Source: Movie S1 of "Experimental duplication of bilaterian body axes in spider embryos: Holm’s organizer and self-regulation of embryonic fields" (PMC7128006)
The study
The authors revisit classical embryology done on spiders in 1952, using cell removal by laser and tissue transplantation, and film how the embryos develop afterwards.

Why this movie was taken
To repeat, in the common house spider Parasteatoda tepidariorum, an old experiment in which the cumulus (a small whitish cell cluster on the germ disc) was removed. Two embryos at the early cumulus-shifting stage are filmed side by side. In the right embryo the laser was aimed at the cumulus and some surrounding area; in the left one, the control, a region of similar size was hit but part of the cumulus was spared. No fluorescent marker is described; the germ disc and cumulus look whitish. The irradiated area is marked in red. Opening frames are before irradiation; recording starts several minutes after it. Clock in days:hours:minutes, last reading 05:04:02. Scale bar 100 µm. Labels: cm, cumulus; ex, extraembryonic region; Pp, pedipalp; L1–L4, walking legs.

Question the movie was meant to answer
Does removing the cumulus change how the embryo develops, and if so, in what way and when?

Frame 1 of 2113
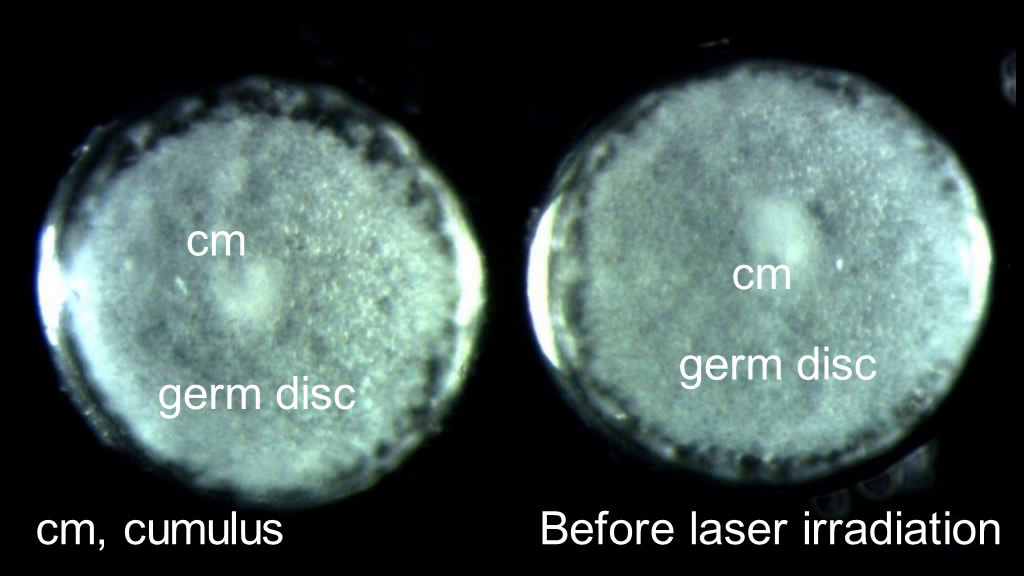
Each embryo is at the stage when a nearly radial sheet is about to acquire a dorsal-ventral axis. The germ disc is an epithelium lying over the yolk, and its centre and rim correspond to the future posterior and anterior. The cumulus is a compact group of mesenchymal cells beneath this epithelium, so it shows as a denser whitish patch, probably because the clustered cells scatter more light.

In earlier work on *Parasteatoda*, the cumulus forms at the disc centre and migrates toward the rim. Its cells express the BMP-type ligand Dpp, and the overlying epithelium responds with Smad activation. Where the cumulus arrives, cells take on a dorsal, extraembryonic fate and the disc opens there; the opposite side becomes ventral. The laser therefore tests whether this moving source is needed to break the disc's symmetry, with the partly spared cumulus controlling for tissue damage itself.

Both embryos are still intact. Each has one cumulus within a continuous germ disc that shows no opening or segments. The cumulus lies near the centre on the left and somewhat off-centre on the right, consistent with early shifting, though a single frame cannot show migration or its direction.

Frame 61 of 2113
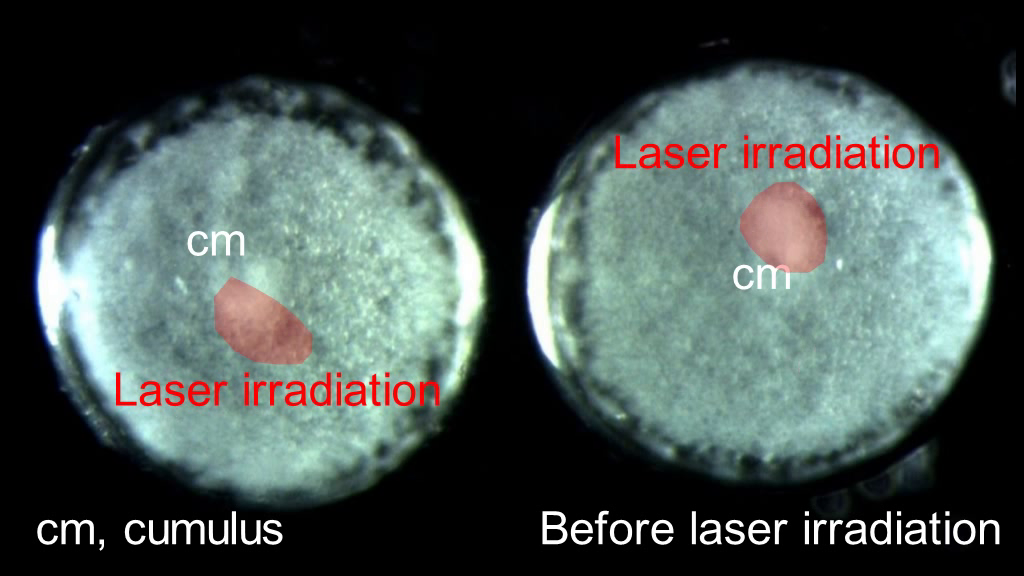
Neither embryo has changed: the cumulus and germ disc look the same as before, and this is still the tissue before irradiation. What is new is the map of which cells the laser will hit.

In the right embryo the target covers essentially the whole cumulus plus a narrow margin of disc, so the presumed Dpp source should be lost as a unit. In the control, the target takes one side of the cumulus and the neighbouring disc, leaving a whitish remnant outside it. Both embryos should therefore suffer a similar wound, probably including some of the epithelium overlying the cumulus, but only the control should keep signalling mesenchyme. If a partial cluster can still migrate and signal, the control should form a dorsal side despite its injury.

The outlines show where the laser was aimed, not which cells died; a few surviving cumulus cells on the right could still weaken the test.

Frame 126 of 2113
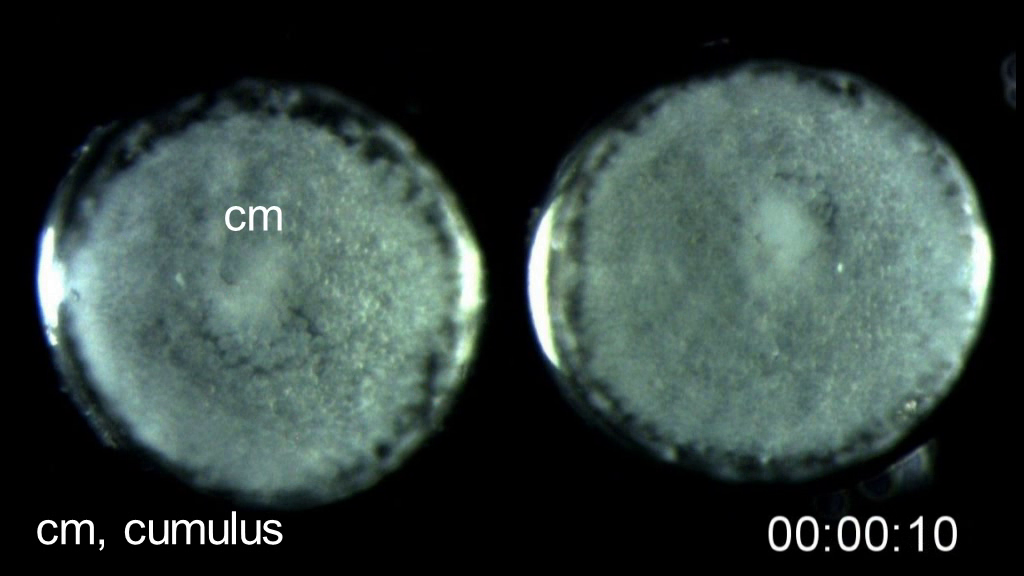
Both germ discs are now wounded, and the damage is local. Dark, branching cracks border the irradiated cells: an arc through and beyond the target on the control's non-cumulus side, and a shorter set along one flank of the right target. Epithelial cells there have probably died or lost adhesion, so that neighbours pulled apart and exposed darker gaps over the yolk. The rest of each disc remains continuous, so the laser did not disrupt the whole embryo.

In the control, the spared cumulus side, still labelled, merges into a hazy whitish area extending over part of the target. In the right embryo, a dense whitish patch still sits where the cumulus was hit. That need not mean the cumulus survived: heat-coagulated or dying cells also scatter light, and debris takes time to clear. Whiteness is therefore a poor viability test here; later movement and signalling effects will be more informative. Neither embryo yet shows cumulus migration or disc opening, as expected so soon after injury.

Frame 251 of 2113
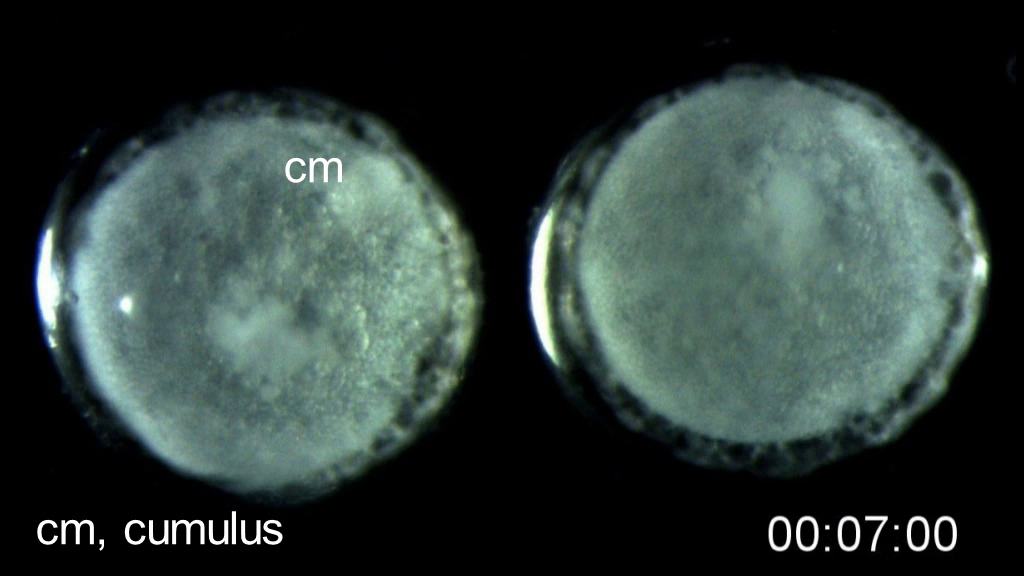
In the control, the spared cumulus is alive and migrating. Within about an hour it separates as a pale cluster from the whitish patch in the irradiated area, then travels toward the rim, approaching it by 7 hours. The larger patch stays near the disc centre, so it is probably dead or damaged cells. In other work on *Parasteatoda*, cumulus cells extend protrusions toward the overlying epithelium and need Hedgehog signalling to migrate; here even a partial cluster does so, presumably carrying its Dpp signal with it.

In the right embryo, the whitish patch remains in nearly the same part of the disc, with small clumps beside it by 7 hours. No cluster separates and migrates, which supports loss of a functional cumulus, although a few hidden survivors are possible.

Both epithelia repair: the cracks close over several hours, and a dark gap that opens beside the control's wound shrinks. Wounding alone therefore does not block migration. Neither disc has clearly opened dorsally.

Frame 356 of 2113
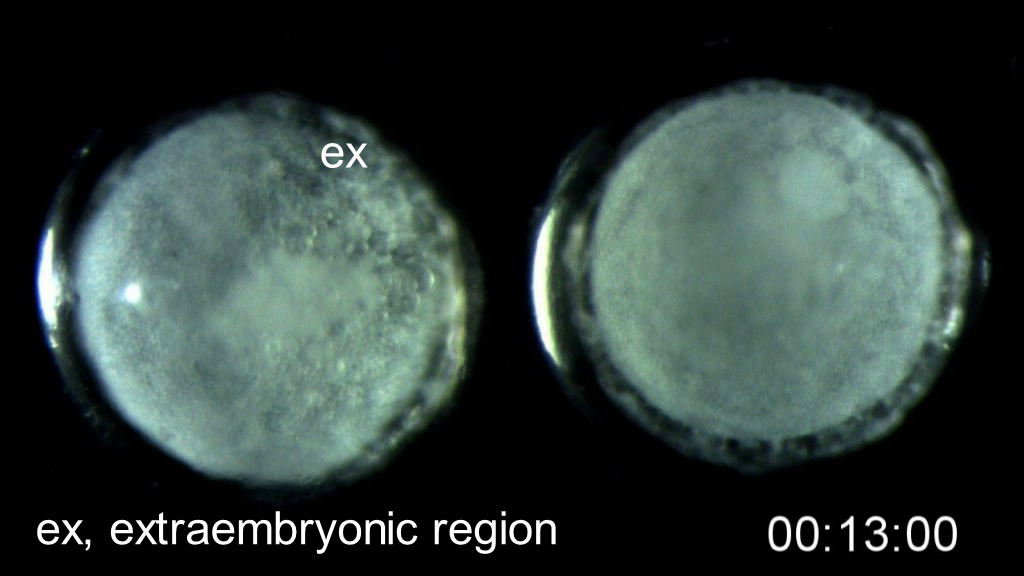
The control's germ disc is breaking its radial symmetry where the spared cumulus arrived. The cumulus reaches the rim by about 8 hours. The authors label extraembryonic tissue from 8:50, when the sheet on the inner side of the cumulus, toward the damaged patch, looks speckled and coarse while the disc edge is still smooth. The edge beside the cumulus then breaks up, mostly between about 10 and 11:30. By 13 hours the cumulus has lost its compact outline, so its cells are probably dispersing, or thinning tissue is obscuring them. In other work, Dpp from the cumulus turns the overlying epithelium extraembryonic, and in a tarantula the cumulus disappears as the dorsal field is established (PMC7128004); here the cells probably flatten and spread, exposing the yolk's texture. The control is therefore opening dorsally despite its wound, while the patch of presumed damaged cells stays central, broader and more diffuse.

The right disc shows no opening: its rim stays smooth and nearly circular all around. Its whitish patch shifts slightly outward but never reaches the rim, and tissue drift could explain this. The embryos now diverge as expected if the cumulus triggers dorsal fate, though delayed opening on the right remains possible.

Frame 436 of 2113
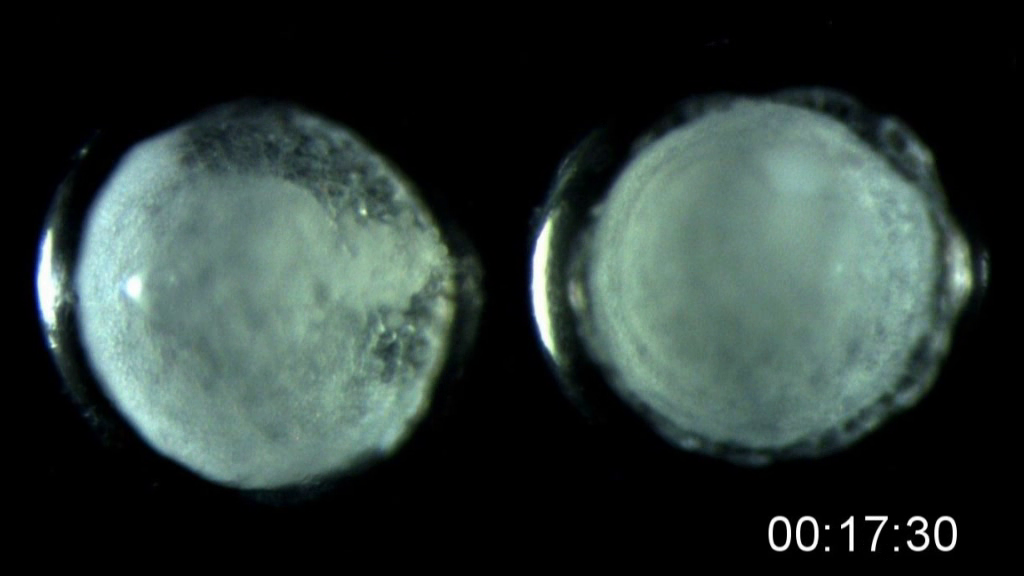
The control's dorsal opening is becoming a distinct field. Its coarse extraembryonic tissue darkens and gains a sharp border against the paler embryonic sheet, most clearly by 17:30, and a second granular patch opens near the rim at about 16:50. Extraembryonic cells there are probably flattening and thinning over the yolk while the embryonic cells stay compact, so the disc is changing into a fan-shaped germ band. A pale tongue still separates the two openings; it could be unopened epithelium or debris beneath it.

The authors now label debris in both embryos, supporting the view that the right embryo's whitish patch is dead material rather than a working cumulus. In the control, rounded bodies reach the rim and bulge beyond it by about 15:50, so damaged cells are probably being expelled.

The right disc still has no opening. Faint concentric arcs appear inside its rim, perhaps early anterior patterning or folding of the sheet, but they keep its radial symmetry.

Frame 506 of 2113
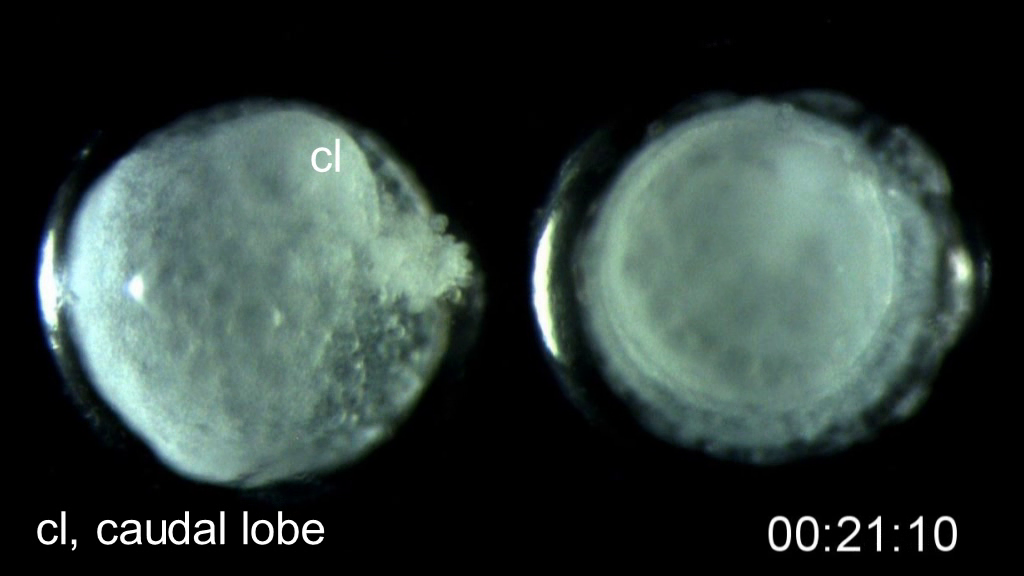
The control is turning its opened disc into a germ band with a posterior end. Its caudal lobe, labelled from about 18:20, is a smooth, rounded front of embryonic tissue that advances steadily over the first extraembryonic field, which narrows to a strip at the egg's edge by 21:10. Posterior cells are probably rearranging to lengthen the germ band, although rotation of the whole sheet over the yolk could contribute. The second extraembryonic area broadens. The pale tongue between the openings now piles outward as loose clumps, favouring debris being extruded over unopened epithelium.

The right embryo still changes, but radially. Its faint arcs resolve into a nearly complete bright ring inside a coarser peripheral belt, with no gap and no caudal lobe on one side. The ring may be a fold, a segmental boundary or the inner edge of a thinning rim. Development has therefore not stalled; without a cumulus, it is the dorsal-ventral asymmetry that appears to be missing.

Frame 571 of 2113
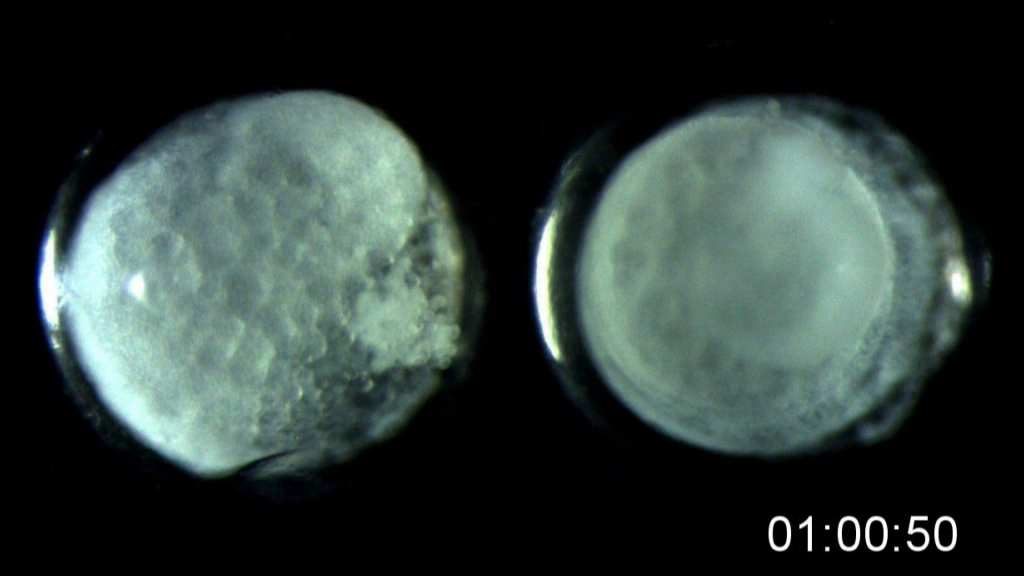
The control's germ band keeps extending at its posterior end. The caudal lobe pushes forward and rounds into a dense, sharply bordered front, while the sheet between it and the pale anterior flank thins enough for large yolk granules to show as rounded bumps. Embryonic cells are probably concentrating in the lobe and flank, leaving a thinner layer between them, though some of that area may be turning extraembryonic. From about 23:40 a dark gap widens between lobe and debris, and by 24:50 granular extraembryonic tissue nearly encircles the clump, so the pale tongue is best explained as debris lying on the extraembryonic field.

The right embryo still has a rounded disc with no one-sided opening, but its centre is no longer uniform. Between about 22 and 25 h the central haze condenses into a dense, rounded, smooth-edged mass that sits off-centre and meets the ring on one side, while the sheet opposite thins enough to show yolk granules. The mass is distinct from the small whitish patch beside it, labelled debris earlier, so it probably represents embryonic cells gathering at the disc's posterior centre. Its off-centre position could reflect tilting of a still-radial disc or a real asymmetry in the sheet.

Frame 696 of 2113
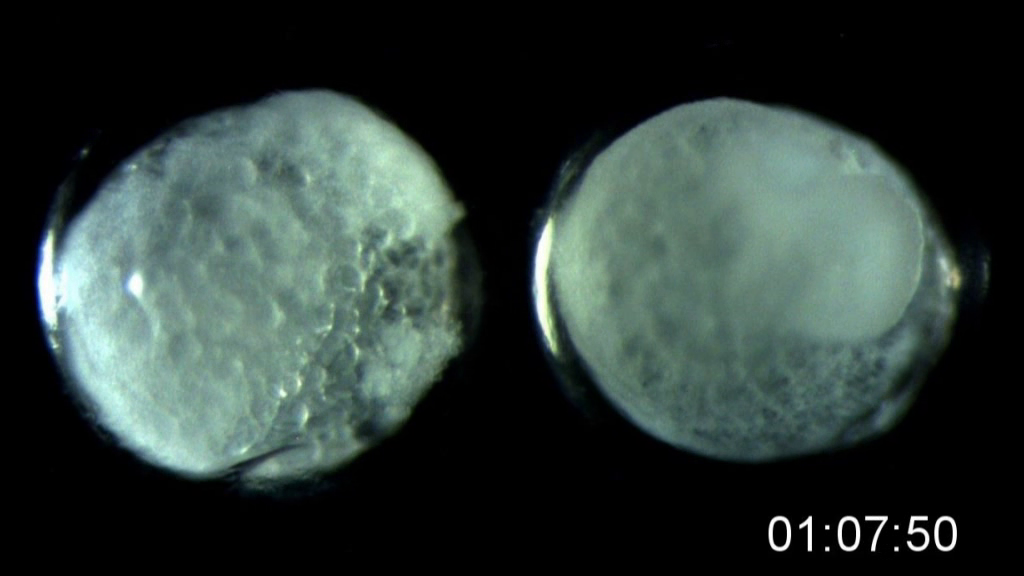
The control is consolidating its dorsal-ventral pattern: the embryonic sheet, now labelled germ band, borders the extraembryonic field along an increasingly distinct line of large, rounded outlines. The caudal lobe keeps advancing, reaching the egg's edge and forming a small projecting lip by about 30:30. It probably extends through cell rearrangement, while extraembryonic cells stay thin over the yolk and the debris drifts aside.

In the right embryo, symmetry now looks less certain. The concentric arcs disappear and the embryonic sheet spreads to the egg's edge on one side. On the other side the dense mass becomes a smooth lobe, sharply bordered by about 26 h, that advances toward the edge. Next to it, the sheet and peripheral belt merge into thin, granular tissue. The lobe resembles the control's caudal lobe, but it does not establish dorsal fate: in *Ets4*-depleted embryos, whose cumulus disperses and which open no dorsal field, the still-radial sheet also builds a tube-like structure at its posterior (PMC5574703). This could therefore be a radial embryo with its posterior pole tilted aside, or late axis formation without the cumulus.

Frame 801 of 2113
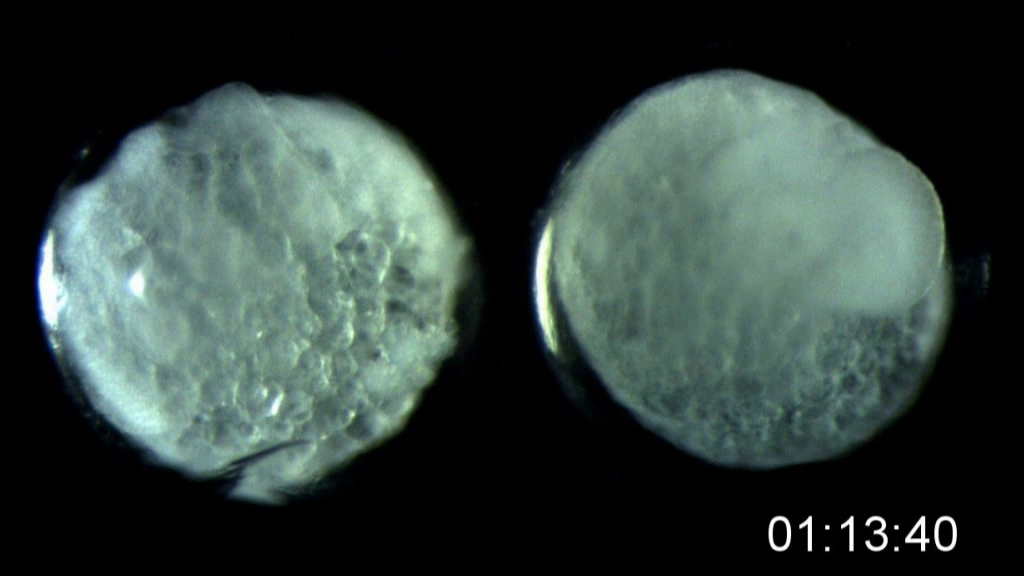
The control's extraembryonic field expands across the former germ-band border. Its large rounded outlines spread along the lower margin, fastest after about 35 hours, probably because embryonic tissue condenses and withdraws while thin dorsal cells expand over the yolk. Near the caudal end, faint parallel bands appear from about 35:40, followed by a mound at the egg's edge. The bands could be early segmental units, but folds in a stretched sheet could look similar, and no limb buds are clear yet.

In the right embryo, the dense lobe advances to the egg's edge and gradually bulges beyond the outline, with a notch forming on one flank. Posterior cells therefore continue to move or accumulate without an evident cumulus. The coarse tissue beside the lobe broadens modestly, but no sharply bordered dorsal field or paired structures emerge. This still fits radial posterior outgrowth seen obliquely, although a delayed axis is not excluded.

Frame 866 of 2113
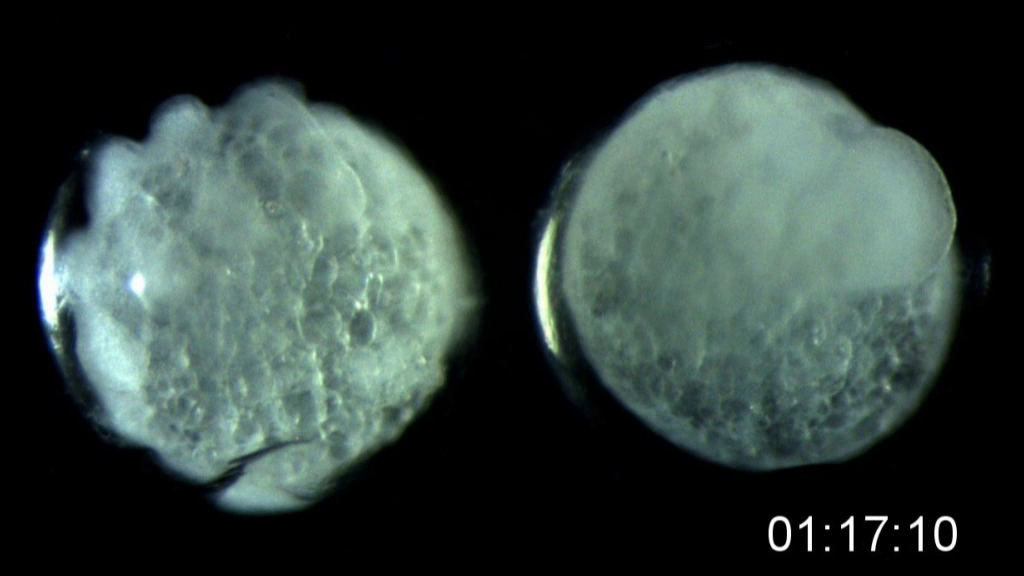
The control's germ band is building serial outgrowths, which strengthens the segmental reading of its earlier bands over simple folding. From about 38:20, rounded whitish mounds rise along the egg's edge beside the caudal end, and by 41:10 deepening notches separate them. They are probably segmental bulges or early limb buds, formed as cells concentrate locally, though none is labelled yet. Embryonic tissue is condensing along the flank too, while the field of large, rounded outlines spreads over most of the visible face, consistent with thin dorsal tissue stretching over yolk as the germ band withdraws.

In the right embryo, the posterior lobe bulges further and its notch deepens, but its surface stays smooth, without serial mounds. The coarse tissue next to it expands gradually and meets the smooth sheet at a clearer border. The embryonic sheet is probably contracting toward the lobe, exposing thin tissue over yolk; whether this surrounds the lobe radially or lies on one dorsal side cannot be told from this view.

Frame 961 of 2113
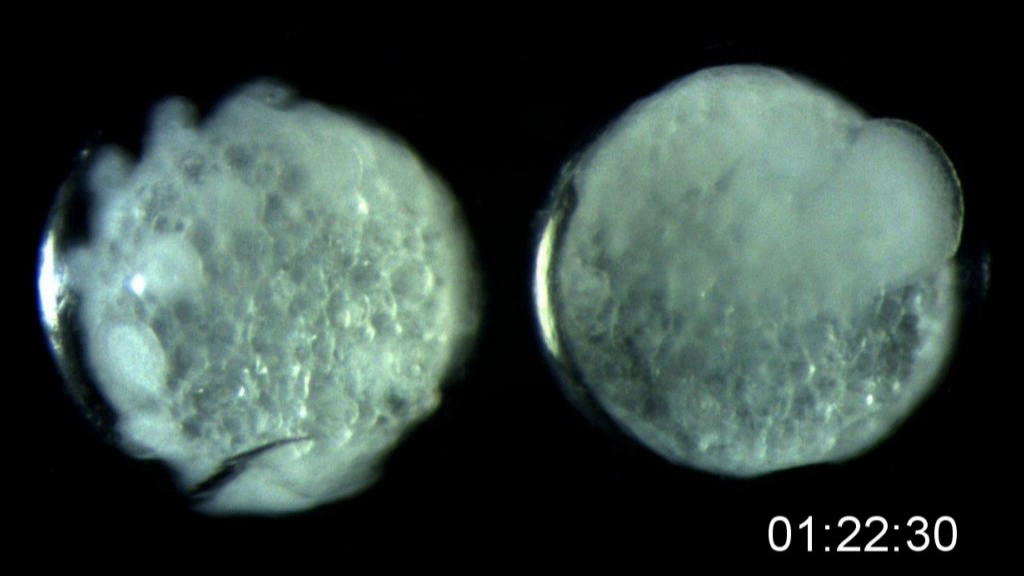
The control's germ band is making appendages. The authors label limb buds from about 41:40, confirming the tentative reading of the mounds. By 46:30 the mounds along the egg's edge are narrower and more finger-like, with deeper notches, so cells are probably growing and rearranging along each bud's axis. Two pale bodies on the near flank also gain smooth, sharp outlines, one by about 43:50. They could be further buds seen end-on, though rounded debris is possible. The field between stays coarse and yolk-textured, as expected of thin dorsal tissue.

The right embryo makes no visible buds. Its posterior lobe protrudes slowly, with a deepening cleft on one flank and a slight constriction on the other, suggesting posterior tissue is still growing or condensing without forming visible limbs. Granular tissue now extends around the side away from the lobe, while the smooth sheet recedes. Exposure on more than one side modestly favours radial contraction toward the lobe over a single dorsal opening, but the far side is unseen.

